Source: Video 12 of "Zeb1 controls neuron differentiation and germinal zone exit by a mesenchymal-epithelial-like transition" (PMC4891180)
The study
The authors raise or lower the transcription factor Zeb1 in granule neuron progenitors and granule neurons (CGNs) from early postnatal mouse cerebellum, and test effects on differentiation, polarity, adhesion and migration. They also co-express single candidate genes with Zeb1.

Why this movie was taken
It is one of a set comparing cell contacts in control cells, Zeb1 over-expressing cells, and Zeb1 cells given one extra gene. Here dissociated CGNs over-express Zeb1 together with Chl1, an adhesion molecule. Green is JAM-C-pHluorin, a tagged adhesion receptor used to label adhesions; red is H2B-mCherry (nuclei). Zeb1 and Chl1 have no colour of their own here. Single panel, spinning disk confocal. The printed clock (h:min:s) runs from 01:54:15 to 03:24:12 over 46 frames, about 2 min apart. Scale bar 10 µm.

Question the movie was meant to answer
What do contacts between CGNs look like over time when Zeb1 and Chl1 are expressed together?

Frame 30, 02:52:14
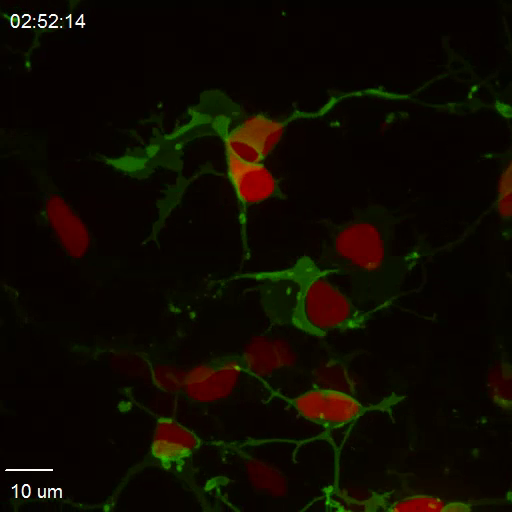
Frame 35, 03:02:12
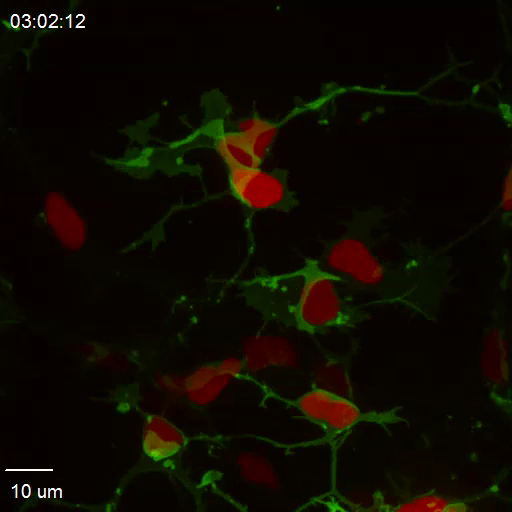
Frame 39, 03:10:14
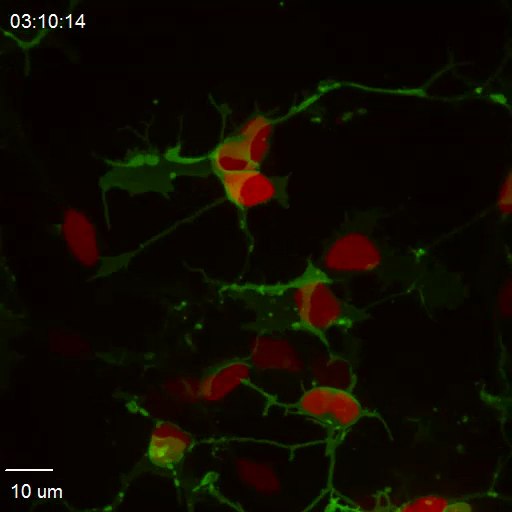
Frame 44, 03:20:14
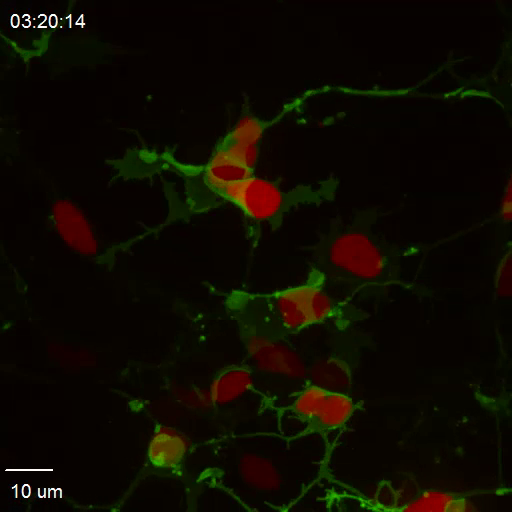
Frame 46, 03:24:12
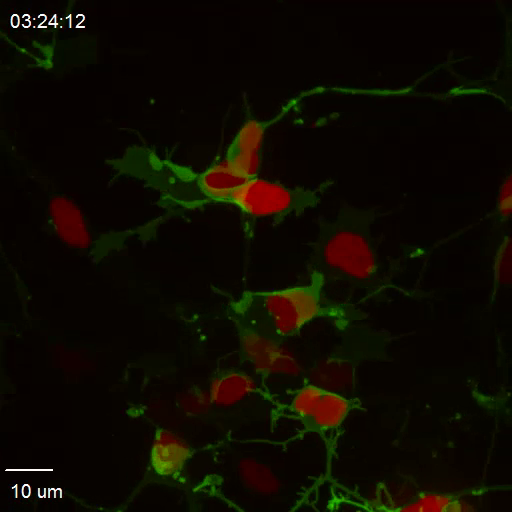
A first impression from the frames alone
Nucleus passes from one side of a nearly stationary JAM-C-rich region to the other. Seen: at 03:02 the nucleus lies beside the JAM-C cup. By 03:06-03:10 the receptor forms a band with bare nucleus on both sides. The band widens by 03:16-03:20, and by 03:24 the bare part is on the opposite side while the JAM-C region has hardly moved. Known: in other granule neurons, somata move past JAM-C plaques. Inference: the receptor-rich membrane may be a fixed anchor the nucleus is pulled past. Alternatively, it may belong to an overlying neighbour or to a cell without a visible nucleus, with the labelled cell crawling beneath it.

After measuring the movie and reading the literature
Neuron's nucleus shifts past its bright membrane patch
One neuron's nucleus slid about 5.6 µm past a green-labelled membrane patch whose front edge stayed put, but the patch also widened, its owner cannot be told, and an untreated control cell does much the same under a neighbour's fibre, so a special anchor is not shown.

What cannot be tested comes first. The movie has no depth information, no separate membrane colour for each cell and no force measurement, so neither the owner of the green sheet nor an anchoring role can be established.

The movement itself is real. Between frames 35 and 46 the lower nucleus moves left by 27 px, 5.6 µm in 22 minutes. JAM-C-pHluorin lies first on its left part, then as a band with bare nucleus on both sides, then on its right part. Relative to the nuclear centre the covered part swings from -0.68 to +0.50 nuclear radii. Drift, repeated frames or a second nucleus do not explain it. This is one of nine partly covered nucleus tracks in the movie.

The receptor region is only partly stationary. Its front edge stays within x = 296-306, but its rear edge spreads from 304 to 318 by frame 45 and its midpoint moves opposite to the nucleus. The larger value in frame 46 includes a separate bright blob. It is a smooth sheet, not a compact plaque.

The other movies make the event look ordinary. A window test that recovers the main event finds one more crossing, in 1 of 7 tracks of the control movie, against 0 of 8 and 0 of 3 in Pard6a and Pard3a movies; the Zeb1 movie had no eligible track. In the control the nucleus visibly slides beneath a straight neurite bundle that continues on both sides. That is the reader's own alternative, seen without Chl1. Separately, one rounded cell in Video 10 shows a boundary sweep over 59% of a nearly still nucleus with no adjacent soma, so a neighbour is not required either.

Two readings remain close. Nuclear movement inside an unevenly labelled cell (47%) fits the shared final outline and the green filling of the vacated space. A partner's sheet lying across the nucleus (43%) fits the earlier cover of the upper nucleus, up to 44%, ending by frame 25, and the control precedent. A fixed anchor gets 7%.

The source paper does not report it in the passages read, and the five figures viewed show no JAM-C imaging. The nearest paper, PMC4289176, already reports granule neuron somata sliding past JAM-C plaques. What remains is one cell with a sheet-like label of uncertain ownership. Interest is low. Z-stacks with one membrane colour per cell would decide ownership; myosin inhibition during a passage would test pulling.

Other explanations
1. Another cell's sheet, with the labelled nucleus passing beneath (about 43%). For: sequential cover of upper then lower nucleus; cup moulded round the lower nucleus; the Video 8 control precedent. Against: final shared outline and filling of the vacated space.
2. Fixed JAM-C anchor the nucleus is pulled past (about 7%). For: stationary front edge; published slide of somata past JAM-C plaques. Against: a broad sheet that changes area; 1 of 9 tracks; a control nucleus gives the same geometry under a passing neurite. No force test.
3. Membrane cap carried round by whole-cell rolling (about 3%). For: Video 10 cell. Against: here the nucleus translates.
Drift, repeated frames and bleaching do not explain it.

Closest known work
PMC4289176 (opened by keyword): nearest. Same: mouse CGNs, JAM-C-pHluorin, same microscope type; the soma translocates past JAM-C plaques that start in the leading process and end in the trailing process; blebbistatin or jasplakinolide stops movement and adhesion dynamics. Differs: no Zeb1/Chl1, actin rather than nuclear marker, compact plaques rather than a broad sheet. Left as new: only the sheet-like form and the Chl1 condition, in one cell whose sheet may be a neighbour's.
PMC3062553 (opened by keyword): SVZa neurons; nucleus moves into a dilation where endocytosis weakens adhesion. Other cell type and adhesion proteins.
PMC5331215, PMC11310688, PMC5532600: search results only, not opened; nucleokinesis, nuclear motors and dilation.

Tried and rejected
Drift and repeated frames: rejected. Two overlapping nuclei: rejected, red uniform. Simple crosstalk subtraction: unlikely; body green changes about 10 levels at the nuclear edge while lamella about 22 falls to about 0. Special to Zeb1+Chl1: not supported; a control shows a crossing. First crossing test missed the main event, giving only 76 degrees, because it compared whole-track quarters; its negatives are discarded. It also flagged two further main-movie tracks (140 and 130 degrees) in which the covered patch moved more than the nucleus; these are not crossings. Segmentation failed at frames 30-31, outside the event.

